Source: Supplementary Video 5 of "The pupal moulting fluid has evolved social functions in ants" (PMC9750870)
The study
The authors isolate pupae of the clonal raider ant Ooceraea biroi from their colony, then put them back together with adults or larvae, and test how the life stages affect one another.

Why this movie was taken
It is a behavioural recording to accompany experiments on where adults put larvae. It shows O. biroi adults, pupae and young larvae together in a small arena. The pupae had been kept without adults for 1 day; adults then had access to them before the larvae were added. No dye or fluorescent marker is mentioned; this is ordinary colour video. The first frame is a wide view with a row of ten pupae and three dark adults; the last is a much closer view, so the magnification changes. How the pupae are held is not stated for this movie; a related assay used double-sided tape, ventral side up. No clock, scale bar or labels are visible in the two frames checked, and playback speed is not stated.

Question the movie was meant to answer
What do the adults do with the young larvae and the pupae when all three are together?

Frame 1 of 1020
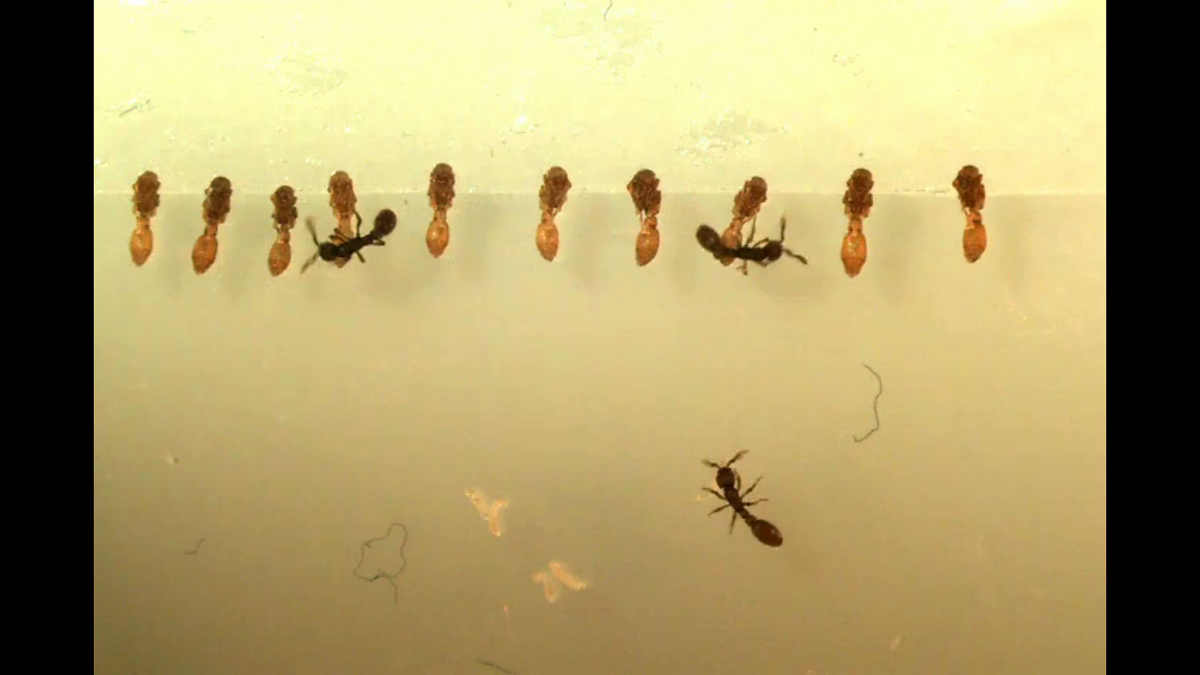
This is a small clonal raider ant society reduced to three life stages. Adult workers do all the moving, feeding and cleaning; young larvae, legless and nearly immobile, depend on where workers put them; pupae neither walk nor feed. *O. biroi* colonies are queenless and their brood develops in synchronized cohorts, so young larvae normally share the nest with late-stage pupae. In other work on this species, late pupae secrete a nutritious fluid derived from moulting fluid, which adults drink and young larvae can feed on; if it is not removed, it can kill the pupae. The day without adults probably let fluid build up, and the later adult access may have removed some of it. The test is whether workers, free to choose, bring larvae to the pupae.

At the start, the stages are still largely apart. The ten pupae are well along in development, with head and thorax already darkened and the gaster paler. Two workers stand across pupal gasters, consistent with inspection or tending, though mouthpart contact and drinking cannot be resolved. The third is out on the open floor, where pale larvae lie in two small clumps, with part of another pale body just showing between this worker's legs. No larva is clearly visible on a pupa, and no droplets can be made out at this magnification.

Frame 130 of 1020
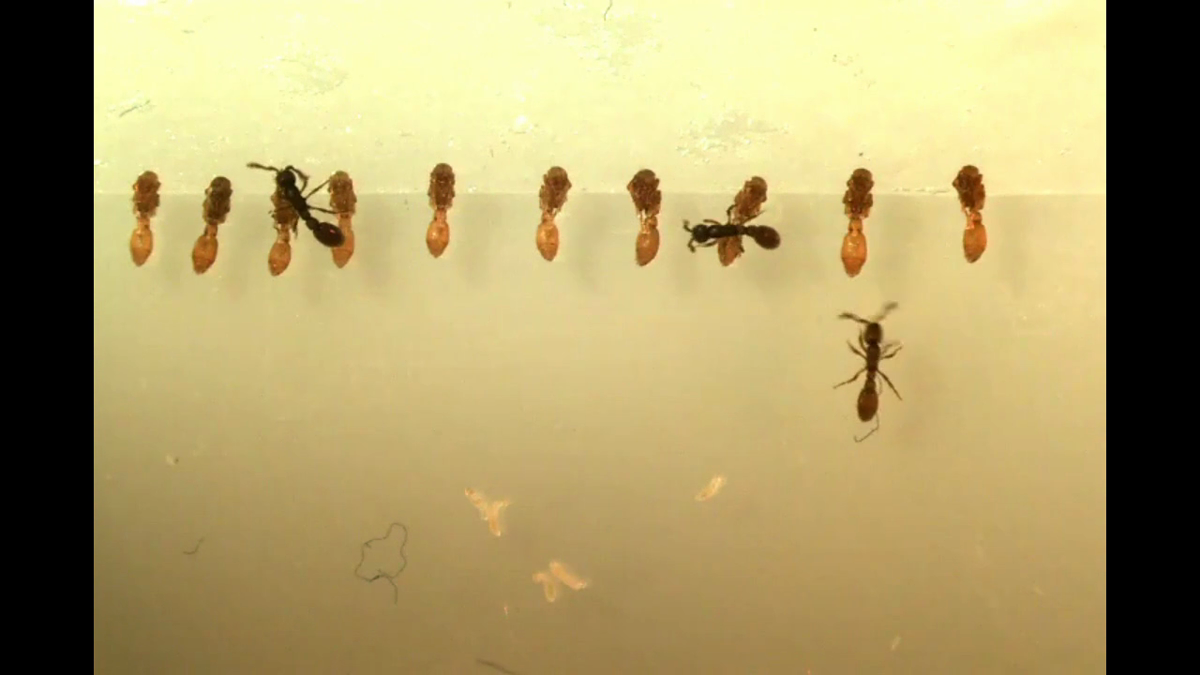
The workers are still searching and tending, and no larva has been moved yet. *O. biroi* is blind [PMC8244912], so workers find and identify brood mainly by smell and touch through their antennae. The floor worker fits this: it leaves a single larva beside it, pauses and turns on open ground with its antennae sweeping fast enough to blur, then heads toward the pupae with nothing visible in its mandibles. It may be following pupal odour or simply exploring; one path cannot tell these apart. That larva stays put even though one of the worker's legs rests on it early on, and both clumps stay put too.

The other two workers stay with the pupae. One shifts from the fourth pupa to the third, ending over its head and thorax; the other works along the eighth toward its head, then turns across its gaster. Such close inspection could include licking or drinking fluid, but mouthpart contact is not resolved.

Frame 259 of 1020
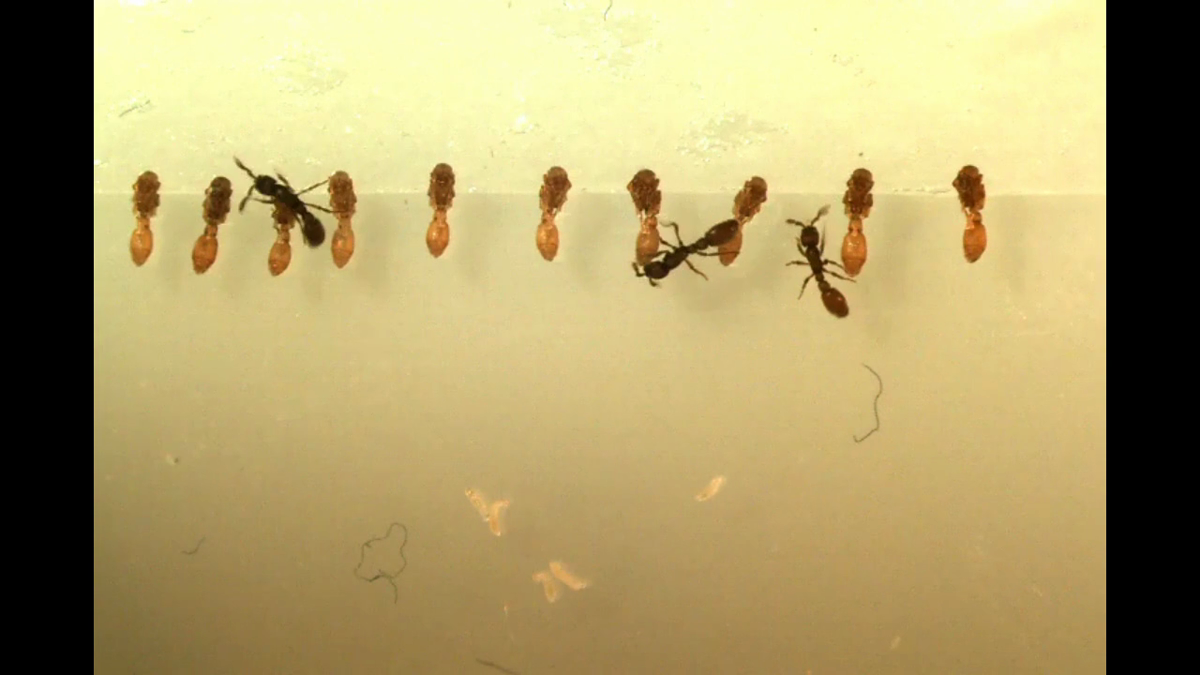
All three workers are now at the pupae, so adult attention is on the pupae while the larvae wait untended. The former floor worker walks up to the ninth pupa, brings its antennae to the tip of the gaster, then slows sharply. It swings toward the gap beside the eighth and turns back along the ninth's flank. This slowing fits contact or short-range odour cues holding a worker near brood, and modestly favours attraction over aimless exploration, though a single approach could still be chance.

The worker on the eighth pupa stretches across to the seventh, reaching its gaster tip with head and antennae while its own gaster stays over the eighth. The third worker only pivots on the third pupa. Moving between neighbours like this probably lets workers sample several pupae, but drinking cannot be seen. No larva has been carried, so pupal inspection so far precedes any larval placement.

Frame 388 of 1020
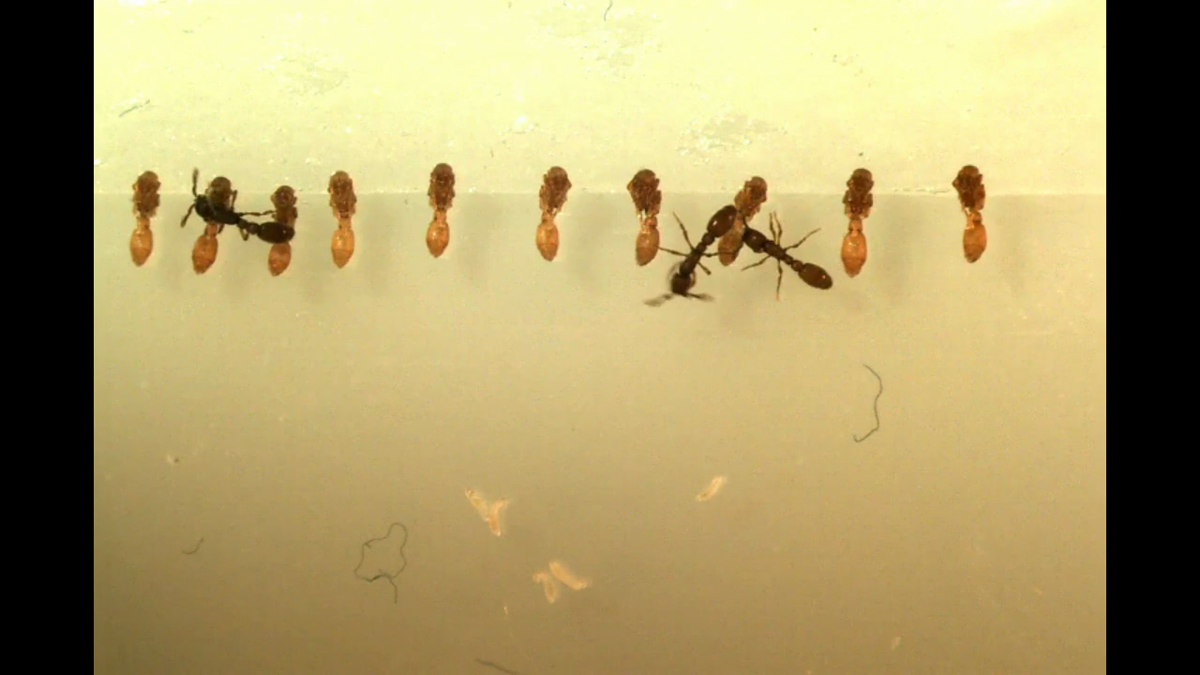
The workers keep their attention on the pupae, and two now gather at the same one. The former floor worker turns off the ninth pupa, crosses to the eighth in the first half of this interval, then stays with its head against the pupa's waist region, next to its nestmate's gaster. Staying this long strengthens the case for attraction over wandering, but the attractant is unclear: pupal odour or fluid, the nestmate, or both. Its head finally presses in closer, as in licking, though its mouthparts are hidden.

That nestmate withdraws from the seventh pupa's gaster tip and stands nearly still over the eighth, then turns its head toward the open floor with antennae sweeping fast. It is probably sampling for new cues; it has not set off toward the larvae.

The third worker does more than pivot now, stretching from the third pupa onto the second's head and thorax. All three larval sites are unchanged, so transport has still not begun.

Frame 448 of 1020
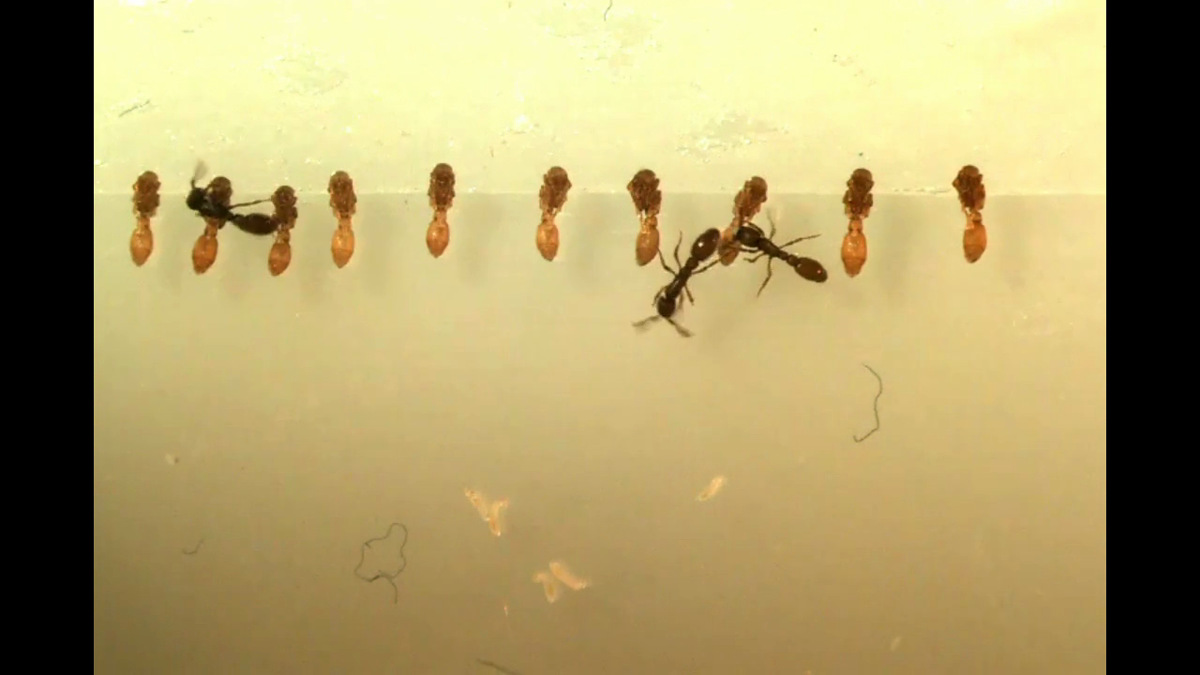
The worker on the eighth pupa is wavering between brood and open floor, as expected if it samples cues on both sides before committing to a direction. It first swings back toward the tip of the seventh pupa's gaster, holds its head close by, then turns out to the floor again with both antennae sweeping. By the end it stands farther out, its gaster slipping off the eighth pupa, so it may be about to leave. It could be smelling the larvae or just scanning; the movie does not yet separate these.

The former floor worker barely shifts, keeping its head at the eighth pupa's waist even as its nestmate draws away. This favours the pupa itself over the nestmate as what holds it. Prolonged licking or drinking would fit, but the mouthparts remain hidden.

The third worker edges farther onto the second pupa, drawing its gaster off the third. All larvae remain where they were, with none being carried.

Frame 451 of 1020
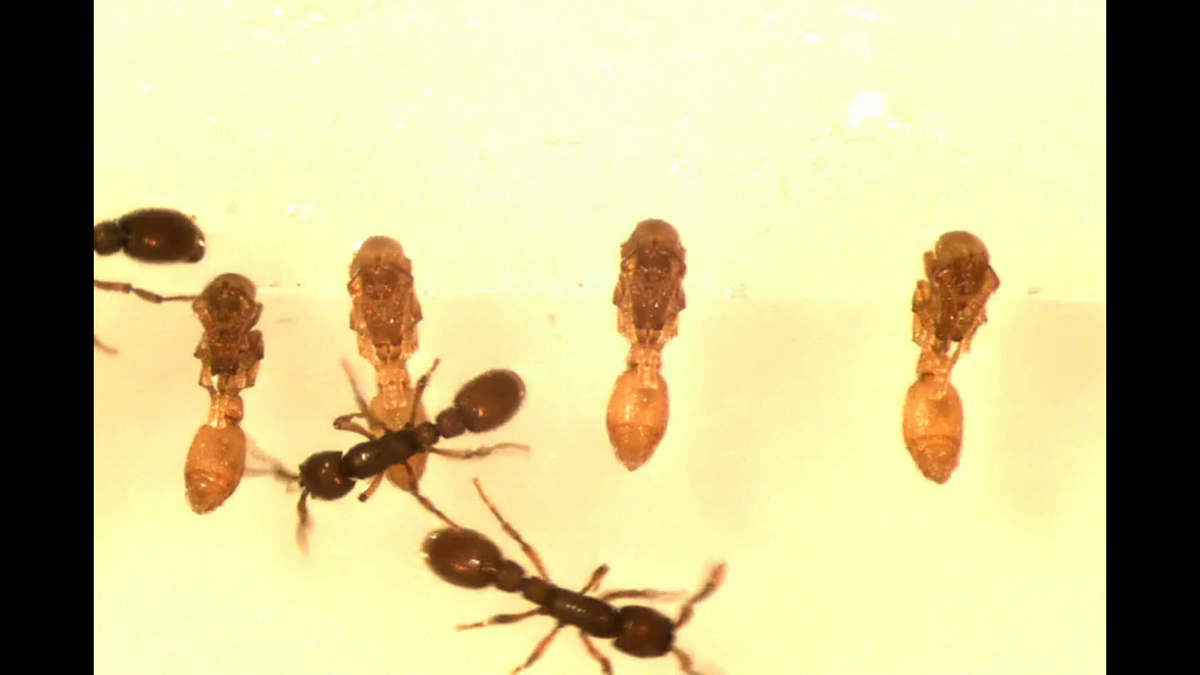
The movie jumps here to a closer view after an unknown time gap, so the workers' new positions are not one continuous movement and I can no longer tell which worker is which. The spacing and offsets of the four visible pupae match the third to sixth in the row. The larvae seen earlier would lie outside this view, so their absence does not mean they were carried.

One worker may already be carrying a larva. It straddles the fourth pupa's gaster and sweeps a blurred antenna at the third's flank, probably sampling its odour by contact, while a small pale body sticks out in front of its jaws, barely visible against the floor. A young larva is the likeliest identity, picked up during the gap, though no segments are resolved. Adult interest also now centres on pupae further along the row, which suggests it is not fixed on the eighth. Another worker faces open floor, roughly toward where the larvae lay, but its mandibles hold no visible larva. The third is mostly out of view beside the third pupa's head.

The pupae lie ventral side up, legs folded, with no obvious droplets or larvae on them. Earlier worker feeding could explain the lack of fluid, as could low secretion.

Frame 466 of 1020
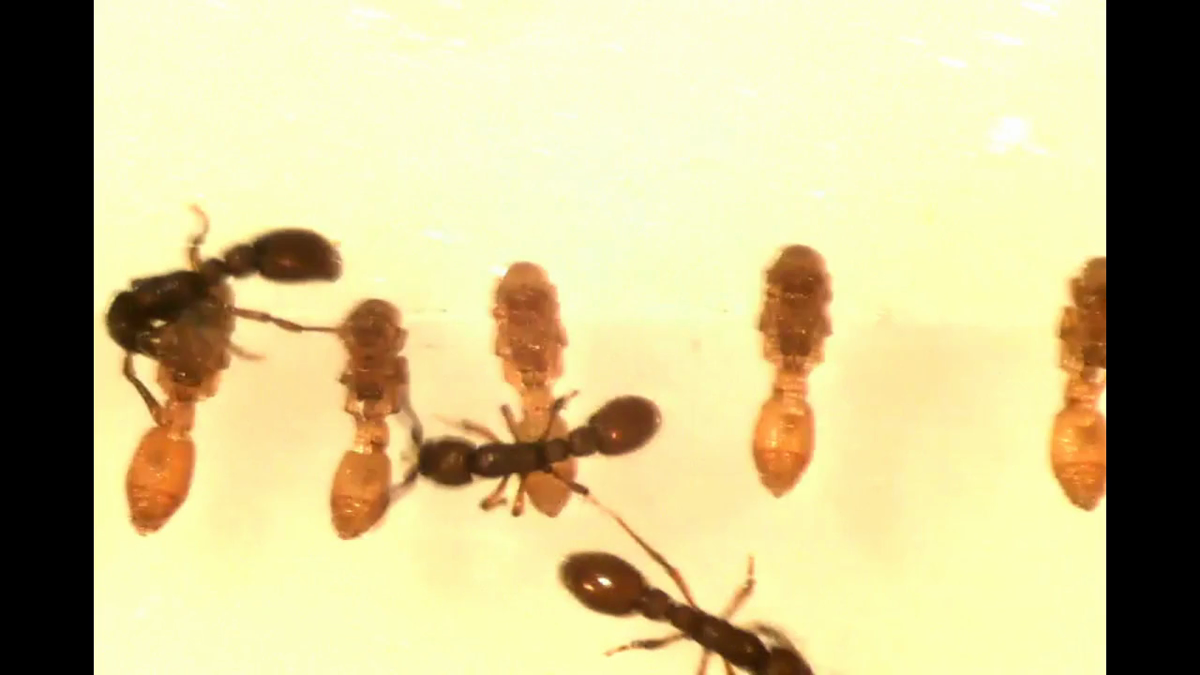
The workers keep examining the pupae, and the worker that seems to hold a larva now probes one pupa much more fully. Astride the fourth pupa, it keeps its footing but reaches with one antenna, then swings its head closer to the third. It ends with one antenna along that pupa's waist and the other along its gaster. Moving from a single touch to paired contact would let it compare surface chemistry at two points, probably refining a first cue. The small pale body stays at its jaws throughout, faint where the view blurs, as expected of a gripped load. With its mouthparts occupied and short of the pupa, this is antennation rather than drinking, and may be the sampling that comes before a larva is set down.

The shifting view also shows that the worker I placed beside the third pupa's head is on the second pupa, with only a leg resting on the third. It is bent over the second pupa's head and thorax, a posture compatible with licking, though its mouthparts are hidden. The floor worker holds its place while its antennae sweep fast, so it is scanning rather than travelling. No larva lies on any pupa in view.

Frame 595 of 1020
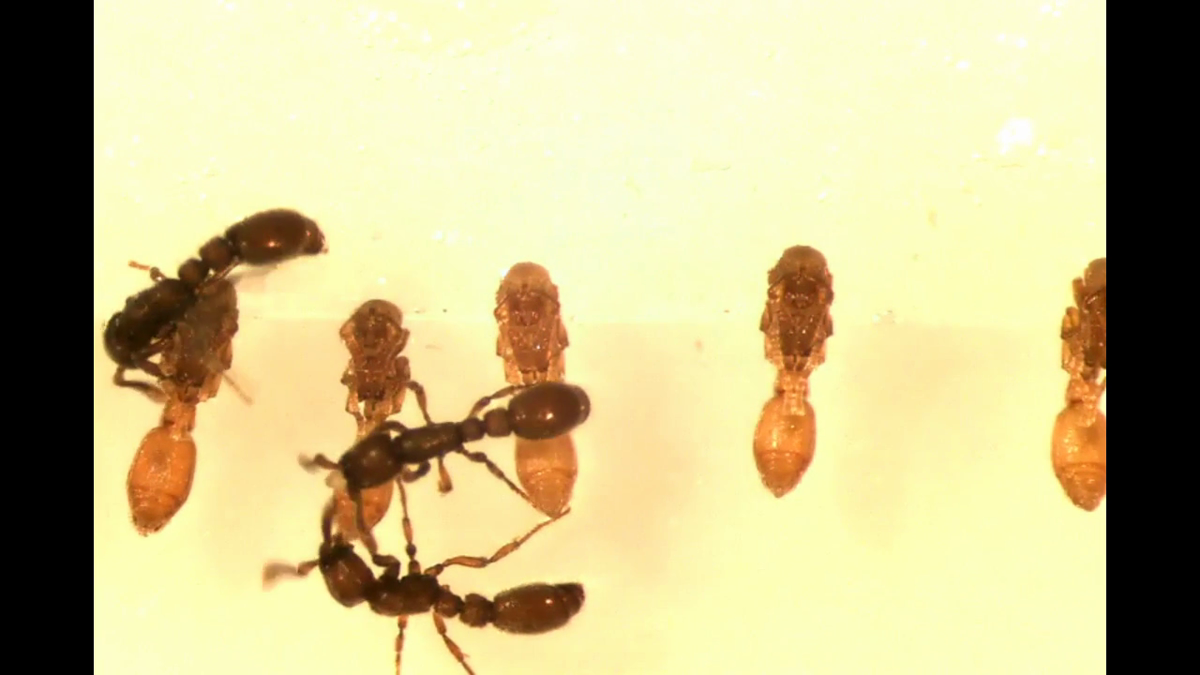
The worker based on the fourth pupa is clearly transporting something, most likely a young larva. The small pale body at its mandibles stands out over the third pupa's waist, then its head, and again at its gaster at the end. Segments are not resolved, but the body keeps its place at the jaws while the head swings widely, so it is carried rather than a glint on the pupa.

This worker moves up the third pupa, swings off beyond its head with antennae sweeping, then returns to the gaster and slows. Such a circuit fits a loaded worker sampling sites before release, but no deposit is visible.

The floor worker turns back, almost leaving view, then antennates the third pupa's gaster tip and stays. Pupal odour, the nestmate or its load could each draw it there. The worker on the second pupa remains bent over its head and thorax, fitting continued tending.

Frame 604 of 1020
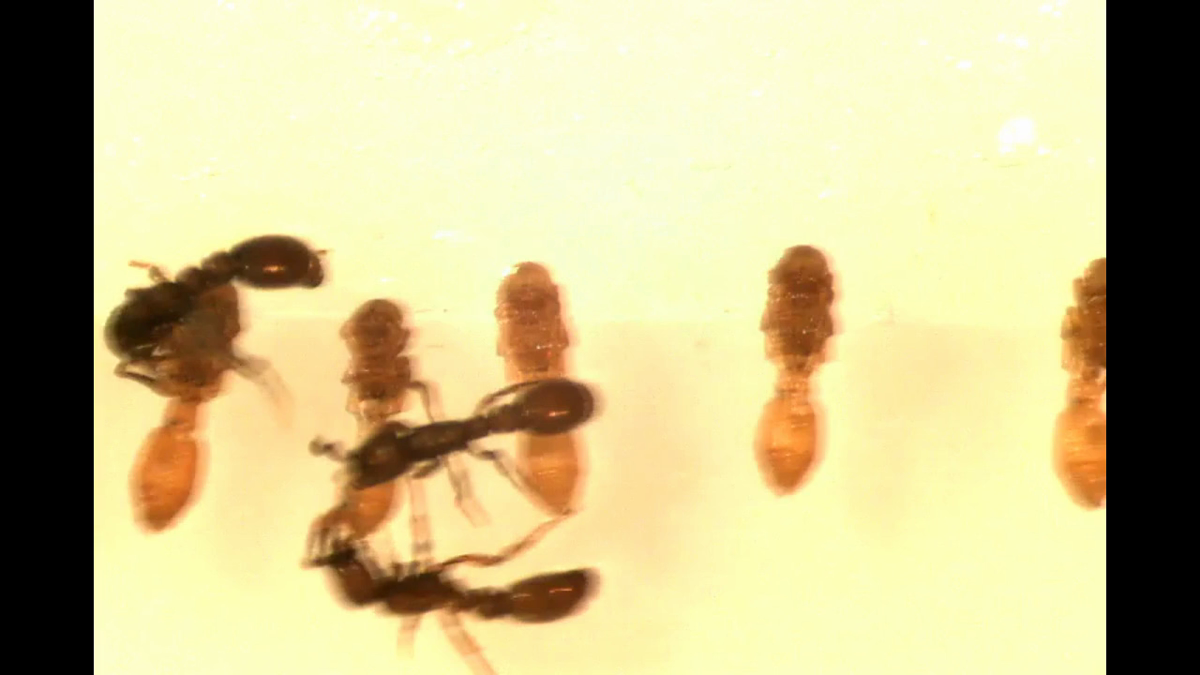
The loaded worker holds its place over the third pupa's gaster without releasing anything, so if it is choosing a site, it has not committed yet. The small pale body stays under the front of its head while its legs remain planted and only its antennae shift. That steadiness favours a carried object over a chance glint and strengthens the larva reading, though no segments are visible.

The floor worker redirects its sampling: it keeps one antenna out over the floor at first, then folds it in until both work close to the pupa's gaster tip and the nestmate's foreleg. Contact cues now seem to outweigh scanning, but pupa, nestmate and load are too close together to tell apart.

The worker on the second pupa lowers its gaster while one leg swings out and back, probably adjusting its footing as it keeps its head at the pupa. The final blur affects the fixed pupae too, so it is not a sudden reaction by the ants.

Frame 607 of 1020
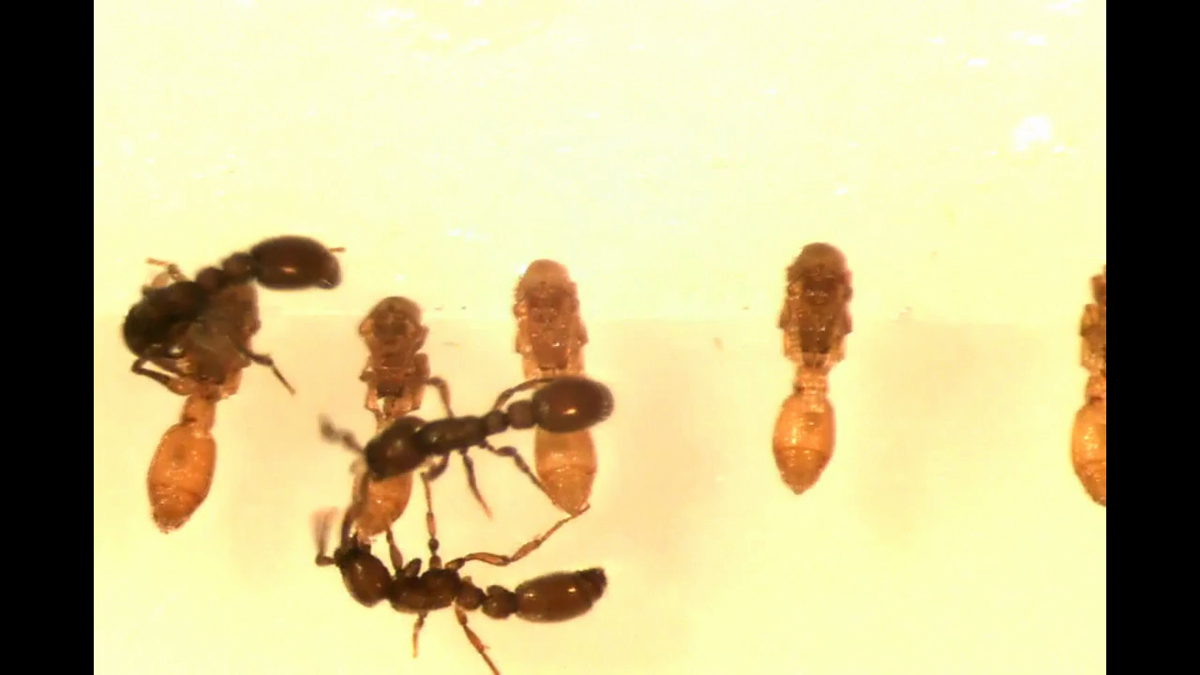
The workers hold the same arrangement over this very short interval: two share the third pupa's gaster while the third stays bent over the second pupa. With the blur gone and the whole view slightly shifted, only antennae and one leg have clearly changed position.

The floor worker continues contact sampling, with its head at the gaster tip. One antenna flicks fast enough to blur, while a slender appendage, either its other antenna or one belonging to its nestmate, lies along the pupa's flank. Its mandibles come near the tip, so licking is possible, but no fluid or mouthpart movement is resolved.

The presumed carrier stays planted with its antennae moving. A small pale bump remains below the front of its head, but is too faint here to strengthen the larva reading, and no larva is visibly released. The worker on the second pupa now holds its outstretched leg still, supporting a footing adjustment during continued tending.

